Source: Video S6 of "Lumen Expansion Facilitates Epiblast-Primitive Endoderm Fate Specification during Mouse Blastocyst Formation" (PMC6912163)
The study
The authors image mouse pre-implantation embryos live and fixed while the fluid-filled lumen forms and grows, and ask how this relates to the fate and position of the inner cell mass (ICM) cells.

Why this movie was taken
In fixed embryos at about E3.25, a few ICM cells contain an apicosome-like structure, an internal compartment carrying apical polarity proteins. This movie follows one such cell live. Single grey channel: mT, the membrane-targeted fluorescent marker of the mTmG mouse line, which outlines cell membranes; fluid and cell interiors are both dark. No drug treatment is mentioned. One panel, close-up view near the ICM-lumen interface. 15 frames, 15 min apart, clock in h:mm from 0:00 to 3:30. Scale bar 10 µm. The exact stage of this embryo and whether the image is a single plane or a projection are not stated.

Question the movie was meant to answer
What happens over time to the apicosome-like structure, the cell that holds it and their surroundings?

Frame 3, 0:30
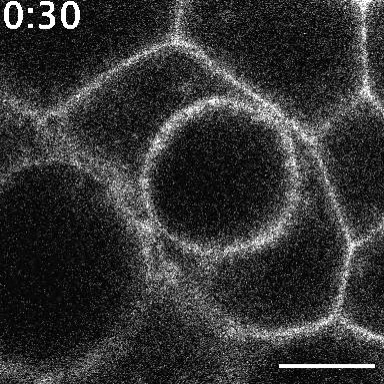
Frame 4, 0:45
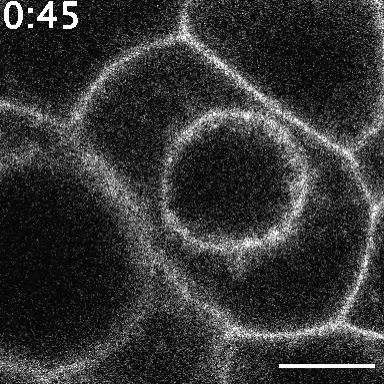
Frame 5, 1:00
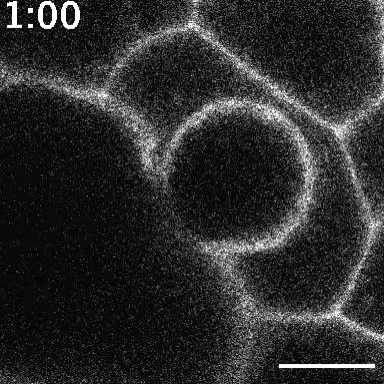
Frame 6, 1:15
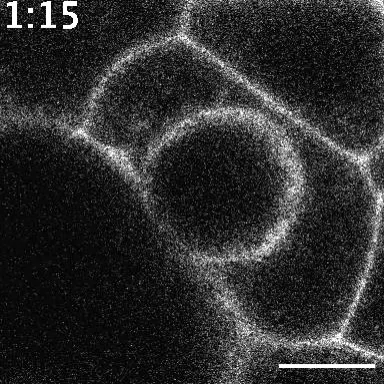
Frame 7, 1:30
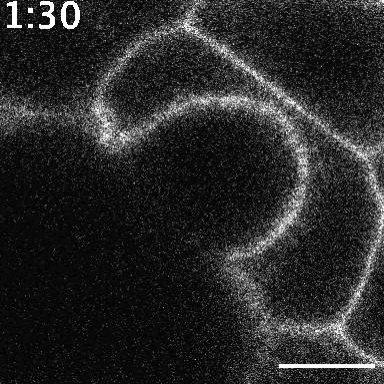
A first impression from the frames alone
A cell-sized intracellular compartment opens into the blastocyst lumen and stays open. Seen: a closed, mT-bounded compartment about 15-16 µm across lies behind a dim partition at 1:00 and 1:15. At 1:30 it is a cup about 16 µm wide at the mouth, continuous with the lumen, and no partition re-forms by 3:30. Inference: the host fuses a whole compartment with its surface, delivering about 2 pL of fluid (if spherical) and a large preformed membrane patch in one step. This differs from gradual vesicle secretion or fluid flow between cells. Fusion, rather than rupture or an opening that began out of plane, is not resolved at 15 min.

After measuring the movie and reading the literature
Cell-held fluid compartment opens into embryo cavity
In one cell of one mouse blastocyst, a closed fluid compartment about 15 micrometres wide opens into the embryo's cavity between two frames 15 minutes apart and then flattens over two hours, as the source paper itself reports with this same movie.

Not testable here: whether the compartment fuses or ruptures, whether it was already open above or below the image, and whether this wall is apical. The movie is one membrane channel, one view, every 15 min, and one event in one cell.

In the early mouse blastocyst a few inner cells hold a large round internal compartment whose wall carries apical proteins. This movie follows one such cell as the cavity reaches it. The first reader reported that the compartment opens into the cavity and does not close again. The pixels support that.

From 0:00 to 1:15 the compartment is a ring 14-16 µm across, 1.6-2.0 pL if spherical. The least bright route from cavity to compartment crosses 82-92 grey levels in frames 2-4, 37-45 at 1:00-1:15, and 12-18, the level of fluid, in all nine frames from 1:30. The cup, with a mouth of about 17 µm at first, then flattens: depth falls from 12.5 to about 4 µm and depth-to-width from 0.74 to 0.20. 'Stays open' is right, but the pocket is absorbed into the surface.

The best explanation is that the compartment's wall merges with the host's surface. Seen is the loss of the partition in one view; fusion and one-step emptying are inferred. The partition at 1:00-1:15 has about 35-40% of the rim's signal and is mostly broader. A later check went against reading this as lost membrane: an ordinary contact between two cells carries a similar signal (70-85 against 56-86), so it is the rim that is unusually bright. The breadth still fits a tilted partition or the blurred edge of a hole out of plane. The cavity enlarges abruptly at 1:00, but a neighbouring membrane stays equally sharp; a shift of plane remains possible. None of the five other movies shows a live opening. The fluid would be about 1% of an E3.5 cavity, read by eye from Fig. 1D.

The source paper states this finding. The video's title says the structures are released into the luminal space when the cell gains a contact-free surface; the text gives 2-3 h after contact and reads tightly curved apical patches in fixed embryos as recent fusion (Fig. 2E-F). A later MDCK study shows bulk delivery of a preassembled apical surface by similar compartments and cites this paper. What remains is quantitative and from one cell: its size, opening in view within one interval, and flattening that may fill most of the quoted release time. I score it low.

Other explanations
Rivals 1 and 2 concern how it opened and are compatible with the main explanation.
1) Opening began out of plane by 1:00 and widened into view by 1:30 (about 35%). For: partition weaker and broader than the rim, as out-of-focus light from a hole's edge would be. Against: still a barrier of 37-45 grey levels in both frames, and its total signal matches an ordinary two-membrane contact.
2) Rupture of a stretched partition rather than regulated fusion (about 25%). For: it lies thin or dim between two fluid spaces. Against: smooth edges and host cell intact to 3:30; not decisive.
3) A lumen pocket cut in cross-section, never intracellular (about 10%). Against: complete ring inside one cell outline at 0:00-0:45 and the authors' z-stack of a comparable structure. For: no z-stack of this cell.
4) Shift of plane revealing an existing opening (about 8%). For: lumen jumps in size at 1:00. Against: back-membrane sharpness and compartment size barely change, and the cup persists in 9 of 9 frames.
5) Display or compression artefact (below 1%).

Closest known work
Nearest: PMC6912163 (source, opened). Same event in the same movie, called release; fusion inferred from fixed embryos. Left as new: only numbers for one event (size, opening within one 15-min interval, two-hour flattening).
PMC13547361 (2026, passages opened): MDCK vacuolar apical compartments deliver a preassembled apical surface by exocytic fusion; cites the source paper for the mouse blastocyst. Same: bulk delivery of a large apical patch. Differs: cell line, new cell-cell lumen.
Taniguchi et al. 2017 (PMC5716285, not opened; known through citations): apicosome in human pluripotent stem cells as lumen precursor.
PMC13641924 (passages opened): Tead4-knockdown outer cells shed PARD6B-positive surface vesicles; a different process.

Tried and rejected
Marker loss from the partition: weakened by comparison with an ordinary contact. Defocus at 1:00: not supported. A repeat in the five other movies: no live opening found; S3 holds a static round compartment. Some polar-fit sectors failed or merged with neighbouring membranes (e.g. frame 3 at 140°, frame 7 at 180°) and were ignored. Compartment fluid falls from 18 to 14 across opening (frames 6-8) against lumen 11; not used as evidence of mixing, because out-of-focus membrane light would do the same. Compartment measures smaller at 0:45 (13.9-14.9 µm), so its size is not perfectly steady. Literature searches found no other live report of ICM apicosome release; the search covers titles and abstracts only.

